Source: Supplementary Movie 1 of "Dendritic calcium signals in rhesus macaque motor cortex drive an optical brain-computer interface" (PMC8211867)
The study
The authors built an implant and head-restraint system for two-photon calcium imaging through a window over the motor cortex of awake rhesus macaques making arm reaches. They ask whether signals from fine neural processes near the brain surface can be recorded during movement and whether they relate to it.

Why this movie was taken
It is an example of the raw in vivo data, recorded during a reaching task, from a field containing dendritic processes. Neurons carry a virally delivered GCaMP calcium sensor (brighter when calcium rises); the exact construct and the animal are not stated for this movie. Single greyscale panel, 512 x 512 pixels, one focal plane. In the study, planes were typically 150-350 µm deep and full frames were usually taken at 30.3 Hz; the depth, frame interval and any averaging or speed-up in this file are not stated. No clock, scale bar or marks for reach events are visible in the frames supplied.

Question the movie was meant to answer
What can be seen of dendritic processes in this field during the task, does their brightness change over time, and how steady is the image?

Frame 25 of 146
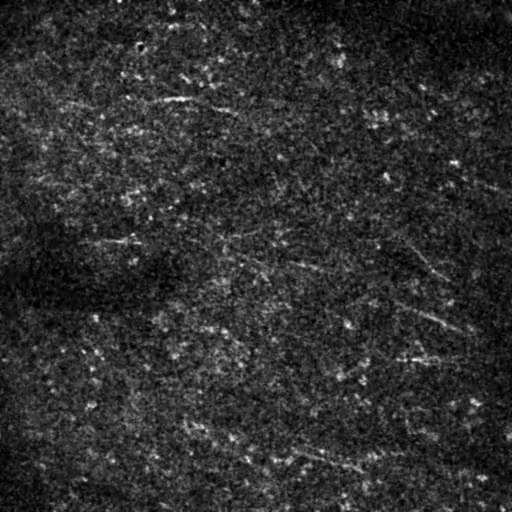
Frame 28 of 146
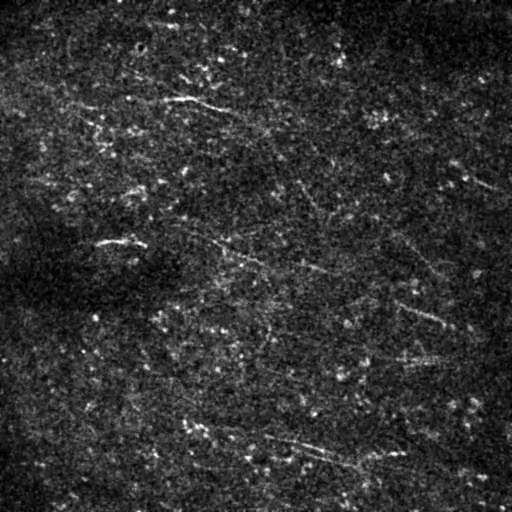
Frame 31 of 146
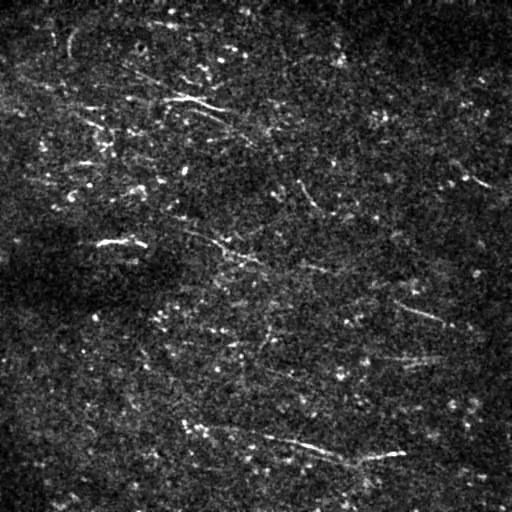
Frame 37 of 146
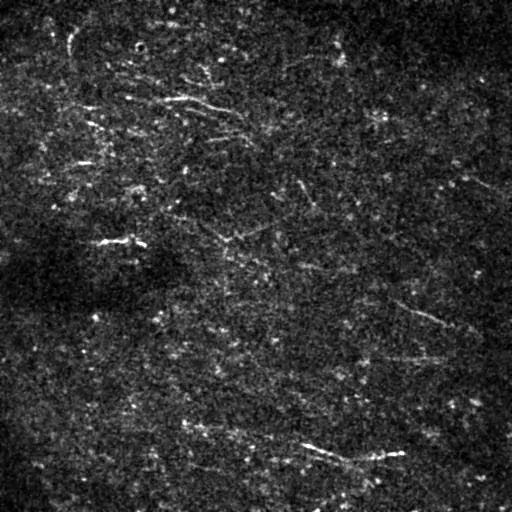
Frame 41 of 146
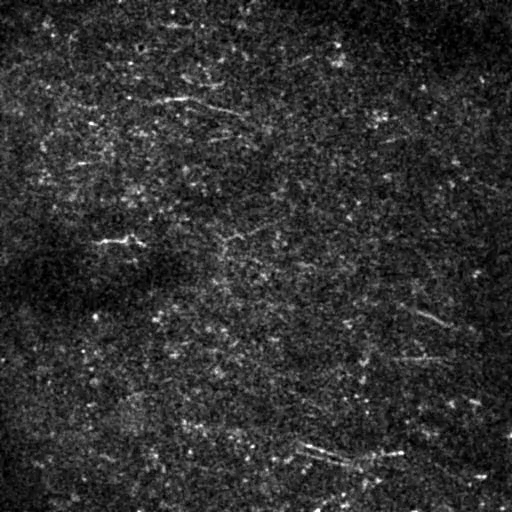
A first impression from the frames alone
Three widely separated neurites brighten almost together but recover at different speeds. The three processes rise within the same few frames (about 25-31), although most of the field lies between them and no connection is visible. When a similar view returns at 115-117, the dark-patch neurite and lower dendrite are only faint. Calcium is therefore a better explanation than focus for most of their rise. The arch and lower dendrite fall first, while the dark-patch neurite stays clear past frame 46. Inference: these could be distant tuft branches of one neuron sharing a spike burst, or different neurons recruited together, for example around a reach. The unequal recovery could come from branch calibre, local pumps or extra local dendritic depolarisation.

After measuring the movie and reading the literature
Distant neurites brighten together, fade slightly differently
In monkey motor cortex, three far-apart nerve processes brighten within a few frames of one another in a single event that dozens of other structures join, and the one that fades last does so mostly, but not only, because a short stretch of it stays bright.

What could not be tested: reach timing, shared parentage and depth. The movie has no event marks, z-stack, red channel or unaveraged frames, and neither other movie holds calcium traces.

What is seen: all three named processes rise, in one of three field-wide brightenings. They gain 70-112 grey levels at peak. The image is steady in XY and saturation is minor. A neighbouring bright band and the dark vessel stay flat, so calcium is the likelier main cause. However, other objects dim at the same time and the view changes slowly, so some focus contribution is likely.

The file behaves like an eight-frame running average. The dark-patch neurite leads, the lower dendrite follows by 1.5-2 frames and the arch by 3.5. They have company: 81 of 350 objects rise, or 52 of 271 with a less biased mask, against 31 and 39 that fall. Most comparison windows give far fewer, but one late window gives as many. The high correlation of the three rests on this event; afterwards it is -0.06, 0.55 and -0.25, in weak signals.

Recovery differs modestly. The dark neurite's half-decay is later than the arch's, but not separable from the lower dendrite's. Its response is wider, partly because it starts earlier. One stretch about 16 um long keeps half of its rise at frames 46-56, while the shaft keeps 22% and the right limb 27%. Without that stretch, the neurite still outlasts the arch slightly. So the delay is strongest in one place, but not confined to it.

The paper supplies context. The field matches session X20170802_018 in Figs. 5 and 7 and Supp. Fig. 9, and apparently Fig. 8. The dark neurite and lower dendrite have similar yellow-green direction tuning by eye and strong modulation; the arch match is uncertain. Fig. 8 traces the boxed lower dendrite to a putative Betz cell with several branches, so a common parent for some processes stays possible. The authors say that they could not assign processes to somas.

Best reading: similarly tuned neurites recruited in one movement-related event, inferred rather than shown. The late tail could be an overlapping bouton, focus drift, a whole-neurite difference or a local plateau. Tails outlasting global events are known in mouse motor-cortex tufts (PMC6821494). What remains new is at most one weak primate example.

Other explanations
(a) All three are branches of one neuron: about 12%. For: r 0.86-0.90 in the whole movie. The lower dendrite lies in the box that Fig. 8d,e,i traces to a putative layer 5 Betz cell with several spreading branches, so sister branches could be in view. Against: r after frame 66 is -0.06, 0.55, -0.25 (weak, little signal there); unrelated neurites reach r 0.9; arch lags by 3.5 frames. Any two sharing a parent is not excluded. (b) Focus shift: about 10% as main cause of the rises, about 35% as a contributor to the tail. (c) Overlapping bouton or spine cluster at x 115-130: about 35% for the tail; this spot is already brighter at rest (48-65 vs 6-22). (d) Local dendritic plateau: about 20%. (e) Whole-neurite calibre or pump difference: about 15%, raised because the right limb and x<115 also recover somewhat later than the arch. (f) Noise for the hot spot: unlikely, 1 of 3100 boxes is as large and 0 as negative, but the place was chosen after looking; among objects, rises of 33 and falls of 29 occur, and 24 of 454 objects follow the hot spot's time course at r>0.8 (10 at < -0.8), which favours shared drift or activity.

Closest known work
PMC6821494 (opened; mouse motor cortex, nearest): most dendritic transients are coincident with global events, and some L5 tuft branches stay elevated for 100s of ms to seconds afterwards. Same: late local tail after a shared event. Differs: it has an apical-trunk reference; here none. PMC8211867 (source, opened): same field, movement-locked co-activation, tuning and pairwise correlation, and a Betz-cell origin for the lower dendrite; no single-event recovery analysis found. PMC6974354 (opened; mouse V1): branches of one L5 neuron r=0.92, 3% branch-specific events; here similar r does not identify a parent. Left as new: only a possible single macaque example of a late local tail. PMC11677229, PMC7001879, PMC12192352: search abstracts only.

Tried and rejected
XY drift, saturation and gain change as causes. Boxcar deconvolution for onsets: noisy. View similarity as depth index: follows activity, so not independent. Correlation as proof of shared parent: carried by one event. My earlier claim that slow recovery is due almost wholly to the hot spot: narrowed after removing it left an excess over the arch. My earlier count of 81/350 as a clean recruitment count: biased mask, narrowed to 52/271 with 39 falling.

